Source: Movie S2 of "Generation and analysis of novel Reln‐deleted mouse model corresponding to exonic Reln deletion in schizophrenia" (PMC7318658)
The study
The authors use CRISPR/Cas9 to make C57BL/6J mice with a Reln mutation modelled on an exonic RELN deletion found in a patient with schizophrenia. Reln encodes reelin, a secreted extracellular matrix protein. They examine the mice's brains and behaviour, and cultured cerebellar neurons.

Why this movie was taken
It is the wild-type control in a set of three genotypes (wild-type, heterozygous and homozygous Reln-del). Cerebellar granule neurons from postnatal mice were allowed to reaggregate in culture, an assay often used to study neuronal migration, and were filmed with an IncuCyte Zoom. Single panel, greyscale transmitted light, with no fluorescent marker. The printed clock runs from day 0, 0:00 to day 3, 3:15; the frame count implies about 15 min per frame. Scale bar 200 µm; printed field 0.85 x 0.63 mm. In this assay the authors measure neurite length and the distance of cell bodies from the aggregate.

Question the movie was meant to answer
How do the aggregate, the cell bodies and any neurites behave over about three days in wild-type culture, as a reference for the mutants?

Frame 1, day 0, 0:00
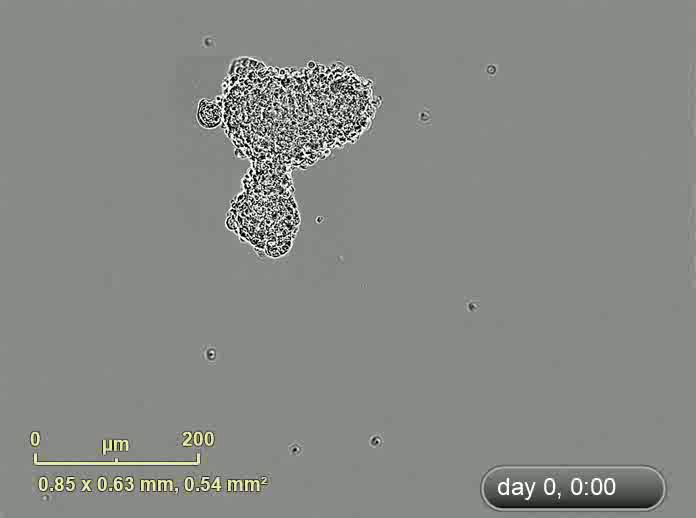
This aggregate is a clump of wild-type cerebellar granule neurons that have stuck to one another and now sit on a culture surface, ready to send out processes. In the postnatal cerebellum, newborn granule neurons first extend axons (the future parallel fibres), then move their nuclei and somata along neurites or Bergmann glia toward the inner granular layer. In reaggregate cultures generally, neurites radiate out first and small bipolar cell bodies then travel along them, driven by microtubules, actomyosin and adhesion. The assay therefore separates two abilities: neurite extension, and how far somata get from the aggregate. Reelin is secreted by neurons of the external granular layer and the cerebellar nuclei, but its established targets there are Purkinje cells, which carry ApoER2 and VLDLR and signal through Dab1 (PMC2242849). Whether granule neurons also respond to it is less clear, so this culture gives the baseline for asking that.

At this moment the neurons are still held together by cell-cell contact. Round somata, under about 10 µm across, pack into a two-lobed mass roughly 250 µm long, whose narrow waist suggests two clumps that joined. A small cluster abuts the larger lobe, and a few isolated round cells or dead remnants lie around it. No neurites or emigrating somata are resolved, so outgrowth has not visibly begun; glia, if present, cannot be distinguished without a marker.

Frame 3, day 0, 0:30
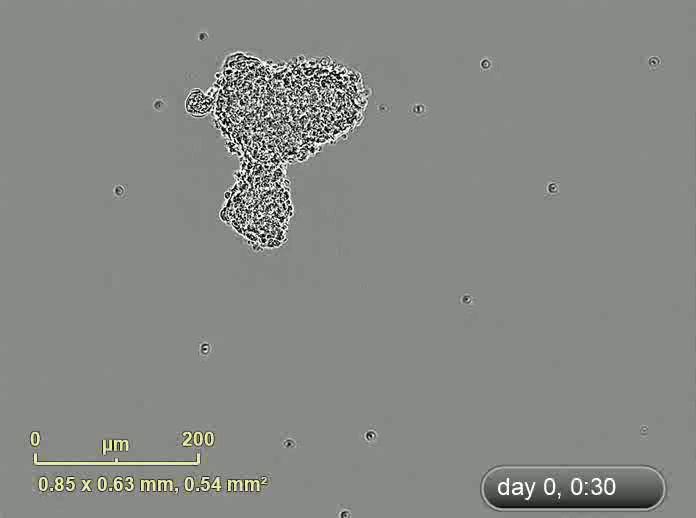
The neurons are probably still settling and attaching, and neither neurite outgrowth nor migration has visibly begun. New round cells appear in open areas, some hundreds of micrometres from the aggregate, with no path leading from it, while a small cell or fragment beside the lower lobe disappears by 0:15. Loose cells landing from, or drifting in, the medium explain this better than crawling, so these scattered cells should not be counted as migrated somata.

The aggregate keeps its two lobes and waist because cell-cell adhesion still holds the somata together. Its shift is mostly shared with the isolated cells, so it is field drift rather than locomotion. The lower lobe's free end becomes slightly blunter, and the small side cluster loses its round outline and sits a few micrometres farther out, joined by a narrow bridge of cells. Local adhesion and cortical tension may be rearranging these contacts, though passive settling or tilting could do the same.

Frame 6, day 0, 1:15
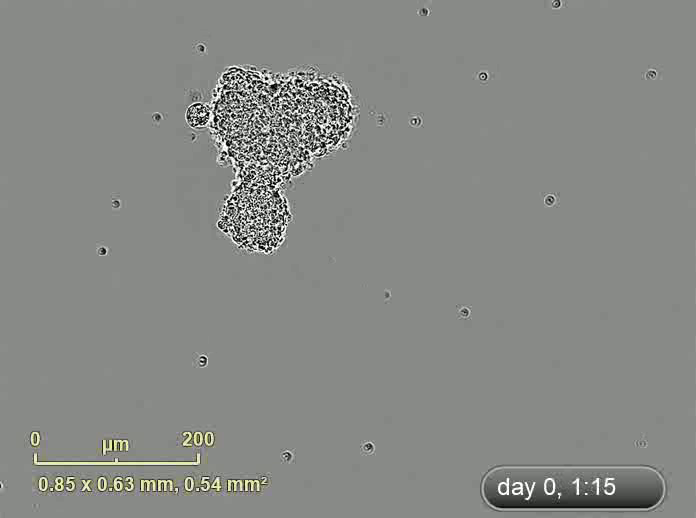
The neurons are pulling their clump tighter rather than sending processes out. Allowing for the drift shared with the isolated cells, the aggregate shortens by roughly 10 µm and the far side of its larger lobe draws in by about as much, while the lower lobe's free end rounds off. Cadherin-type adhesion and cortical actomyosin tension probably drive this compaction by minimising exposed surface, though settling or tilting could also shrink the outline. The waist persists, so the lobes have not merged into one sphere.

The side cluster becomes a smooth ball by 1:00, resting against the lobe through a narrow contact, so its earlier loss of roundness was temporary; this fits surface tension within the cluster. Small round bodies lie loose beside it and along the lobe margin, perhaps shed or newly landed cells or debris. Two more appear in open areas by 1:00, again without a path from the aggregate. No neurite or migrating soma is resolved yet.

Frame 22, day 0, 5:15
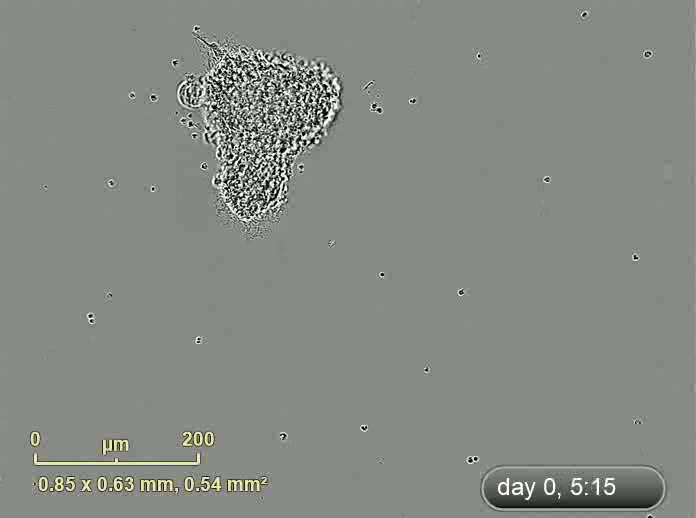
The neurons have begun sending processes onto the culture surface, so neurite outgrowth starts within the first few hours. The first hint appears at one corner of the larger lobe at about 3:15. By 4:00 a tapered bundle of fine processes projects there, while a fuzzy fringe surrounds the free end of the lower lobe and spreads to about 20 µm by 5:15. Actin-rich growth cones and adhesion to the substrate probably drive this, although non-neuronal cells could contribute to the fringe. Focus moves toward the substrate at about 3:45, so outgrowth may have begun earlier than it looks.

The bundle grows out from the aggregate and reaches roughly 50 µm, ending beside a round cell that was already there at 1:15 and has moved only with the field. That cell is therefore neither an emigrated soma nor the source of the processes, though it may now be a contact. From about 4:45 one soma bulges from the aggregate's edge into the base of the bundle, but it advances only a few micrometres by 5:15.

The waist fills in as the aggregate shortens slightly, so the lobes are now merging by continued compaction.

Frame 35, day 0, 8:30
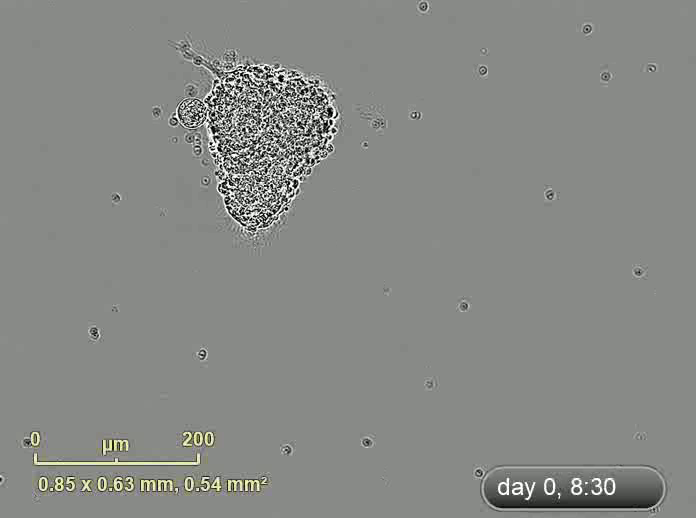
The neurons now send the first cell body out along a neurite, while the aggregate finishes merging into one wedge-shaped mass. The soma that bulged into the base of the corner bundle at 5:15 can be followed from frame to frame: it passes the landed cell at about 6:30 and lies nearly 50 µm farther out by 8:15, near 16 µm/h. A second leaves the aggregate's edge from about 6:30, and the bundle holds several rounded bodies by 8:30. Because these somata keep moving along the bundle, migration fits better than landed cells or swellings, and it begins only hours after the neurites. Microtubule motors and actomyosin probably pull the nucleus forward.

The bundle itself reaches about 70 µm, perhaps held together by adhesion between neurites, while shorter separate processes spread from the larger lobe beside it from about 6:15. At the lower lobe's free end, the short fuzz resolves into fine radial processes some 35–45 µm long by 8:00. Their fainter look at 8:30 reflects focus rising off the substrate, not retraction.

The waist has straightened with little further shortening, so cells have probably rearranged to fill the concavity. The side cluster stays a separate ball despite its contact.

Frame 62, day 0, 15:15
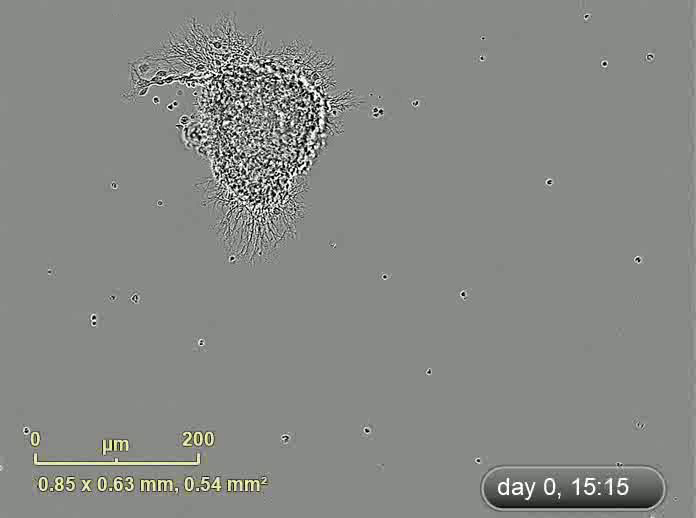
The wild-type neurons are now extending processes from most of the aggregate's edge. The fan at the lower end lengthens to about 65 µm, with gains continuing to about 14:00. The short processes beside the corner bundle spread into a second broad fan around the top of the larger lobe, clearest from about 9:30 and reaching about 60 µm, and a shorter tuft follows on the far side. Growth cones probably pull forward on substrate adhesions while microtubules extend behind them; the flanks stay sparse, perhaps because they touch the surface less.

The original bundle swings sideways by 10:45 and reaches a little over 100 µm. Its leading soma stays nearly in place along it until about 11:15, then apparently advances some 30–40 µm by 13:15, so movement alternates with long pauses. More somata line up behind, oval and aligned with the bundle, the farthest about 85 µm from the aggregate by 15:15. The scattered round cells still only drift.

Meanwhile the aggregate becomes shorter and rounder, probably by continued compaction. The side cluster shrinks and loses its round boundary after about 14:15, so it may be merging after all, with its earlier separateness only a delay.

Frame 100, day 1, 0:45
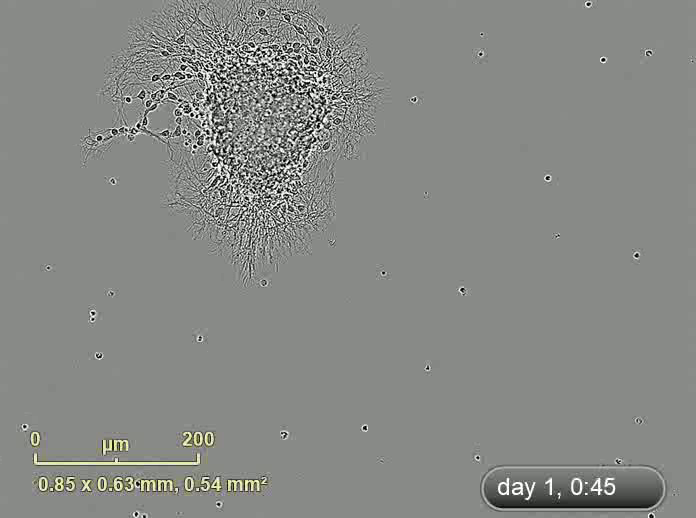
The wild-type neurons now move from outgrowth into widespread migration. Neurites close around almost the whole edge, and somata spread out among them. The lower fan's tip is about 100 µm out but gains little after 21:30, while the once-sparse flanks fill in, so they were late rather than unable to grow.

From about 20:00, teardrop or spindle-shaped somata multiply in the halo, mostly within 50–60 µm of the edge and behind the neurite tips. One is traced directly: a spindle-shaped soma with a leading process runs nearly 50 µm along the flank, parallel to the aggregate's edge, between 20:00 and 20:45. Migration is therefore partly sideways from the start, probably pulled by microtubule motors and actomyosin. Not every body is an emigrant: neurites at the lower fan's tip take up a landed body at about 20:00 and carry it some 25 µm back toward the aggregate, perhaps by retrograde flow or tension.

The original bundle swings and branches into a chain of somata. Its farthest bodies are roughly 130 µm out, and by 23:15 processes link it back to the flank, probably through adhesion under tension. The side cluster dissolves into loose cells by about 16:15, so it has merged or dispersed.

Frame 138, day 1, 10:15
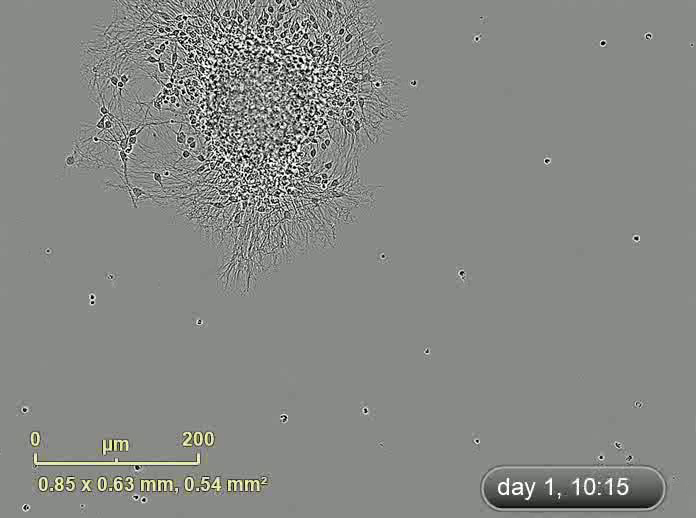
The wild-type neurons are now chiefly moving cell bodies outward, while growth cones advance more slowly ahead. Teardrop and spindle-shaped somata multiply on both flanks and around the larger lobe, many reaching 50–70 µm from an aggregate whose margin loosens and broadens, as expected if cells leave it, though flattening could contribute. The lower fan still has most somata near its base, so extensive neurites alone do not guarantee distant migration. Its tip gains roughly 30 µm, making the earlier plateau temporary.

The original bundle first lengthens, then is remodelled. Its leading soma waits near the end until about 2:00, then runs some 40 µm outward along the newly extended process by 2:45, so the farthest cell in the chain is an emigrant moving in a burst. Between 3:45 and 5:30 the bundle's end parts from that cell, which stays about 160 µm out, and bends inward to where a loose cell lay; it has probably exchanged one adhesion for another under tension. The loose cell may now be in the chain, so not all distant bodies have migrated. By 10:15 the thick strand has loosened into separate somata linked by fine processes, while neighbouring neurites fill the gap toward the lower fan.

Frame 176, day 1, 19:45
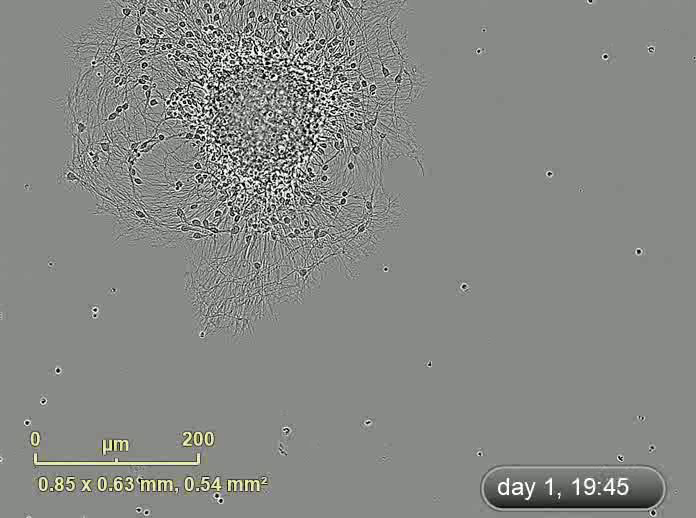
The wild-type neurons now disperse the aggregate's cell bodies into their neurite network, and migration turns partly sideways. The dense core becomes smaller and rounder, losing its lower wedge as separate somata multiply around it, so emigration now explains its shrinkage better than compaction. On the flanks, spindle-shaped somata reach roughly 90 µm from the core.

The lower fan's tip gains about 40 µm after drift, mostly after 13:30, and reaches a landed cell. Somata gather at its base, and by 18:15 two lie well inside it, so their earlier absence was at least partly a delay.

Neurites no longer run only radially: from 13:30 an arc crosses the fan's base and later carries somata aligned with it, while the original chain curves into a loop. In cerebellar microexplants, granule neurons are known to turn perpendicular to radial neurites. Here, neurite–neurite adhesion and tension probably help build the arcs. The farthest cell stays almost still while a tract links it to the arc, probably anchoring it.

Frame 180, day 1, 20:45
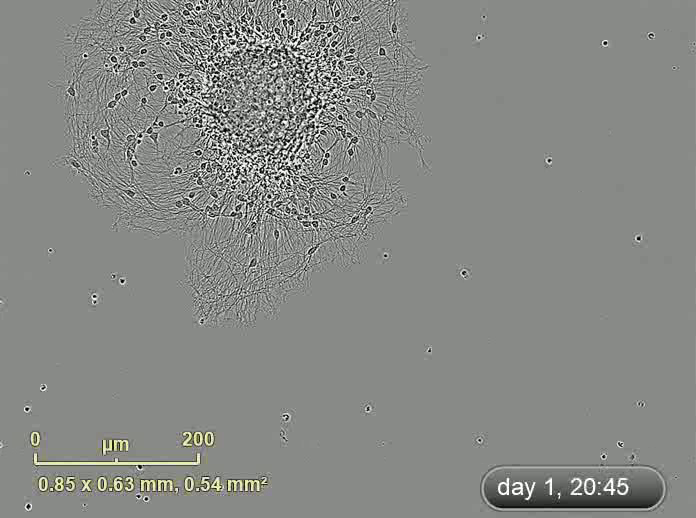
Individual wild-type somata can now be followed travelling along the neurite network, and the longest runs go sideways. On the flank opposite the looped chain, a spindle-shaped soma slides about 45 µm in the hour along outer neurites that run parallel to the halo's border, while its neighbour barely moves. Beyond the chain, another outer soma moves roughly 30 µm along the border.

Outward movement is slower. One soma inside the lower fan stays put until 20:00, advances roughly 10 µm by 20:15, then barely moves. Such stop-and-go motion is typical of granule neurons elsewhere, where actomyosin in the leading process acts before the nucleus follows (PMC4289176). Another soma leaves the arc at the fan's base and enters the radial neurites, moving about 15 µm, so the arc is not a fixed barrier. A third moves a similar distance along an oblique bundle, partly sideways. Direction therefore depends on the track.

Somata in the looped chain mostly remain near its bend, and its farthest cell hardly moves. The fan's tip shows no clear gain, so over this hour cell bodies advance behind a nearly stationary neurite front.

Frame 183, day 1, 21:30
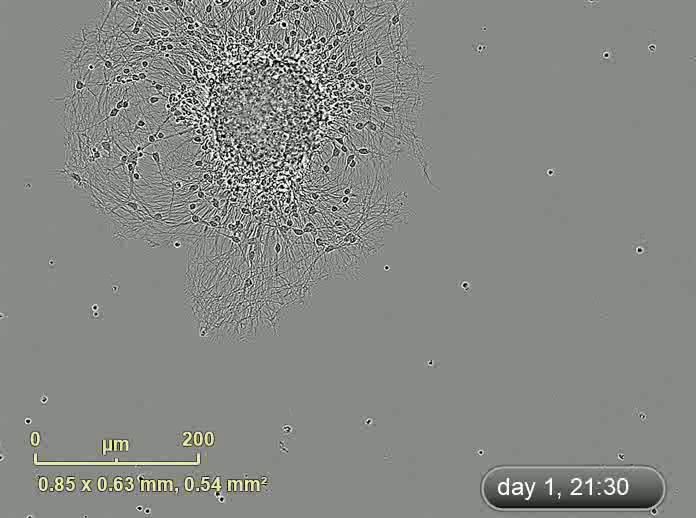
The wild-type neurons keep moving their somata in bursts along the network, with neighbours out of phase. After drift correction, the leading soma in the lower fan resumes after its pause, going about 12 µm further out by small steps. A follower from the fan's base covers nearly 20 µm, mostly after 21:00, while a spindle-shaped soma beside them barely moves. Shared tracks therefore do not synchronise them, so each cell probably controls its own nuclear advance and adhesion turnover.

The soma on the oblique bundle travels about 25 µm sideways and slightly back toward the core. Its path length thus exceeds its outward gain, and distance from the aggregate alone underestimates its motility.

The fan's front remains nearly stationary, but one thin process on the opposite flank appears to gain 10–15 µm after 21:15.

A loose round cell leaves its partner and reaches the halo's edge, covering roughly 60 µm between 21:00 and 21:15. Being carried or rolled by fluid explains this better than neuronal migration.

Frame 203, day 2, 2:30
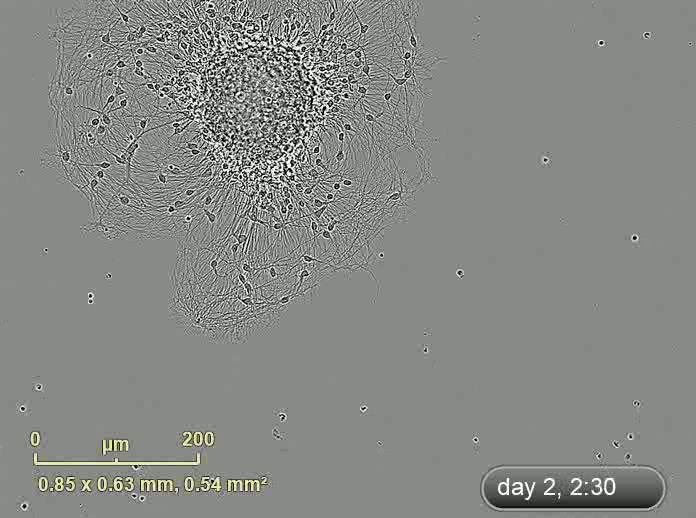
The wild-type neurons now send cell bodies into the lower fan as a second wave, confirming that its earlier emptiness was a delay. About three somata lay well inside it at 21:30; roughly nine do by 2:30, some as a file running outward from the base. Others enter from the flank: from 0:15 two somata slide obliquely along the fan's side margin, the faster covering nearly 100 µm by 2:30, over 40 µm/h. The fan therefore fills from two directions, and these marginal tracks carry the fastest travel.

The leading soma gains about 35 µm outward, mostly before 0:45, pauses, then turns and slides some 20 µm sideways along a crossing neurite. Somata behind it speed up after about 23:15 and close to within roughly 15 µm. Tracks laid by the first neurites probably help followers, but each soma still keeps its own rhythm, and a slow leader may bunch those behind.

The front advances too: the fan's tip gains about 15 µm, and one thin, curved process explores bare substrate beside it. On the opposite flank from the looped chain, outer somata lie nearly 120 µm from the core. In the chain, several somata gather on thickened strands while its farthest cell barely moves, consistent with neurite bundling under tension.

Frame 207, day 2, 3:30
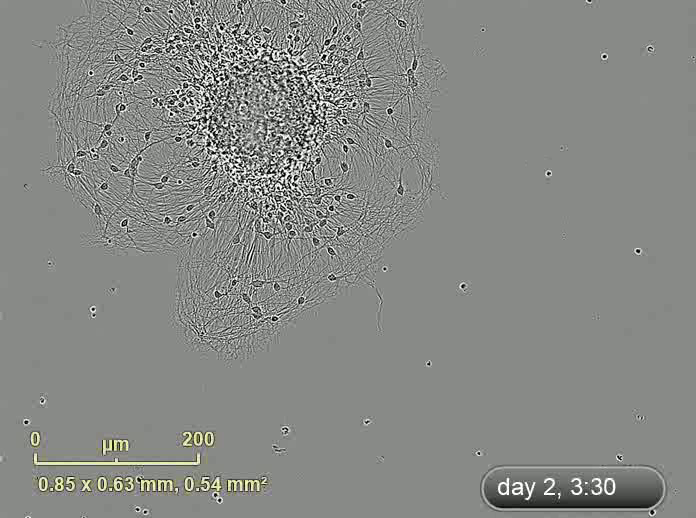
The wild-type neurons keep filling the lower fan from behind, while somata near its front slow and bunch. After drift correction, two followers gain about 20–25 µm outward, mostly after 3:00, whereas another advances roughly 15 µm, mostly by 3:00, then pauses. One soma closes in beside the slow leader, which shifts only slightly sideways. This supports the earlier idea of queueing, though each cell's own go-and-pause rhythm could give the same pattern.

Crossing neurites steer other cells: a soma travels nearly 25 µm along the fan's side margin, in two bursts separated by a pause. Somata on the thick curved strand hardly move, so bundling does not by itself ensure fast migration.

The fan's main tip gains little, but the thin curved process beside it extends about 20 µm over bare substrate. A growth cone at its end probably pulls it ahead of its neighbours. A cluster beyond the fan at 3:15 is gone by 3:30, so it is probably floating debris, not outgrowth.

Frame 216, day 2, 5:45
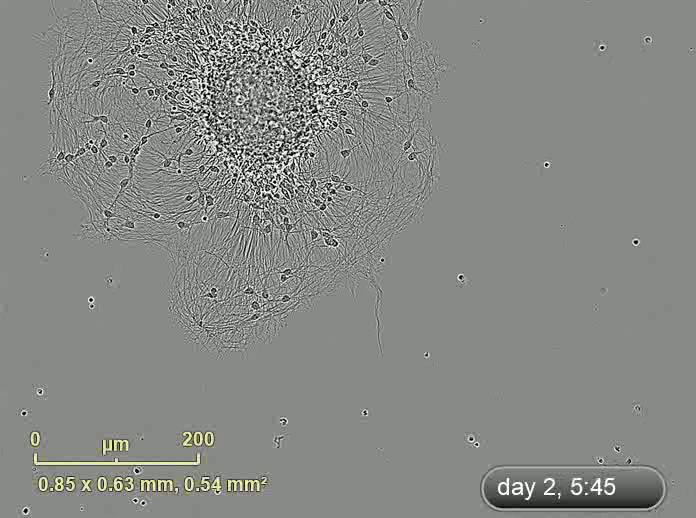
The wild-type neurons have largely stopped adding cell bodies to the lower fan, while one soma turns back and one growth cone keeps advancing. The soma that was sliding along the fan's side margin goes about 30 µm farther by 4:15, almost to the root of the thin process, and pauses there. After 4:45 it returns some 30–35 µm toward the core and joins a small group by 5:45. A granule neuron can therefore reverse along the network, probably by forming a new leading process or shifting traction, and reaching a track does not commit it to following that track.

Elsewhere in the fan, several somata at its base stay almost in place and the gap ahead of them remains sparse. Somata already inside mostly shift only some 5–10 µm or slide sideways along crossing neurites. The second wave has therefore paused, but pausing cells and crowding cannot be told apart.

The thin process lengthens by about 35–40 µm and straightens, whereas the fan's main tip gains little. Tension from its growth cone, balanced by adhesion, probably straightens it as microtubules fill behind. In the looped chain, somata that were bunched at the bend now lie more in file. On the opposite flank, two outer somata come to lie close together.

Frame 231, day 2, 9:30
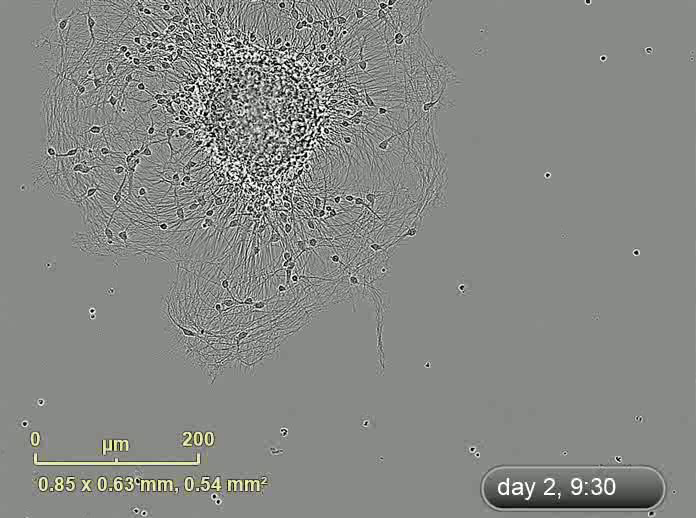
The wild-type neurons resume sending somata into the lower fan, so the pause at 5:45 was another temporary stop. Several cell bodies leave the fan's base, mostly from about 7:00, and a short file of them now occupies the gap that had been sparse. One soma already inside moves roughly 25 µm nearer the front, while its neighbour runs some 85 µm sideways along neurites that curve parallel to the front. Release of waiting cells onto existing neurites probably explains the new entries, which weakens crowding as a lasting block.

Migration also runs both ways along the halo's border. On the flank opposite the looped chain, the two outer somata that had come together separate: one follows the curved marginal neurites toward the fan for about 80 µm, near 20 µm/h, while the other moves about 60 µm the opposite way. The first gains only about 30 µm of distance from the core and the second little over 10 µm, so distance alone would miss most of that movement. The margin sets a path without fixing its direction.

The fronts trade places: the thin process gains only about 10 µm but thickens, probably because other neurites fasciculate along it, whereas the fan's tip advances nearly 20 µm. The chain's somata spread apart.

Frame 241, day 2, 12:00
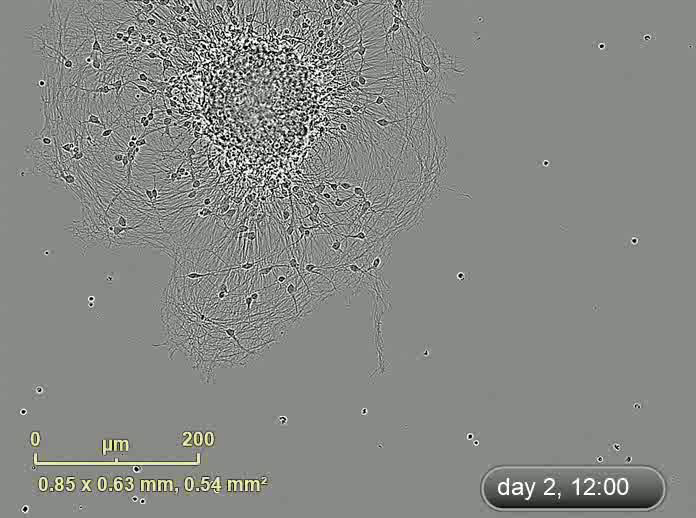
The wild-type neurons now move their somata back toward the core as well as outward, so migration is no longer a one-way spread. The soma that had run sideways along the lower fan's front travels about 50 µm back toward the core along the side margin, mostly before 11:15. It then turns and elongates along a neurite bundle crossing the fan, where several other aligned somata form a loose transverse file. Such a reversal probably requires a new leading process, or switched traction along an existing bundle, so distance from the core can fall even while a healthy cell migrates.

On the flank opposite the looped chain, the soma following the marginal neurites meets a second soma at about 10:30–10:45. The marginal soma continues into the halo, some 60 µm in all, while the second turns outward to the root of the thin process, roughly 30 µm away. Meeting does not stop either cell; each apparently keeps its own track. The second soma's process touches a small landed body at about 10:00, which is drawn nearly 20 µm toward the soma by 10:30, so neurites here can pull loose objects.

Growth cones continue outward: the thin process and fan's tip each gain roughly 15 µm, and fine new processes cross the halo's edge.

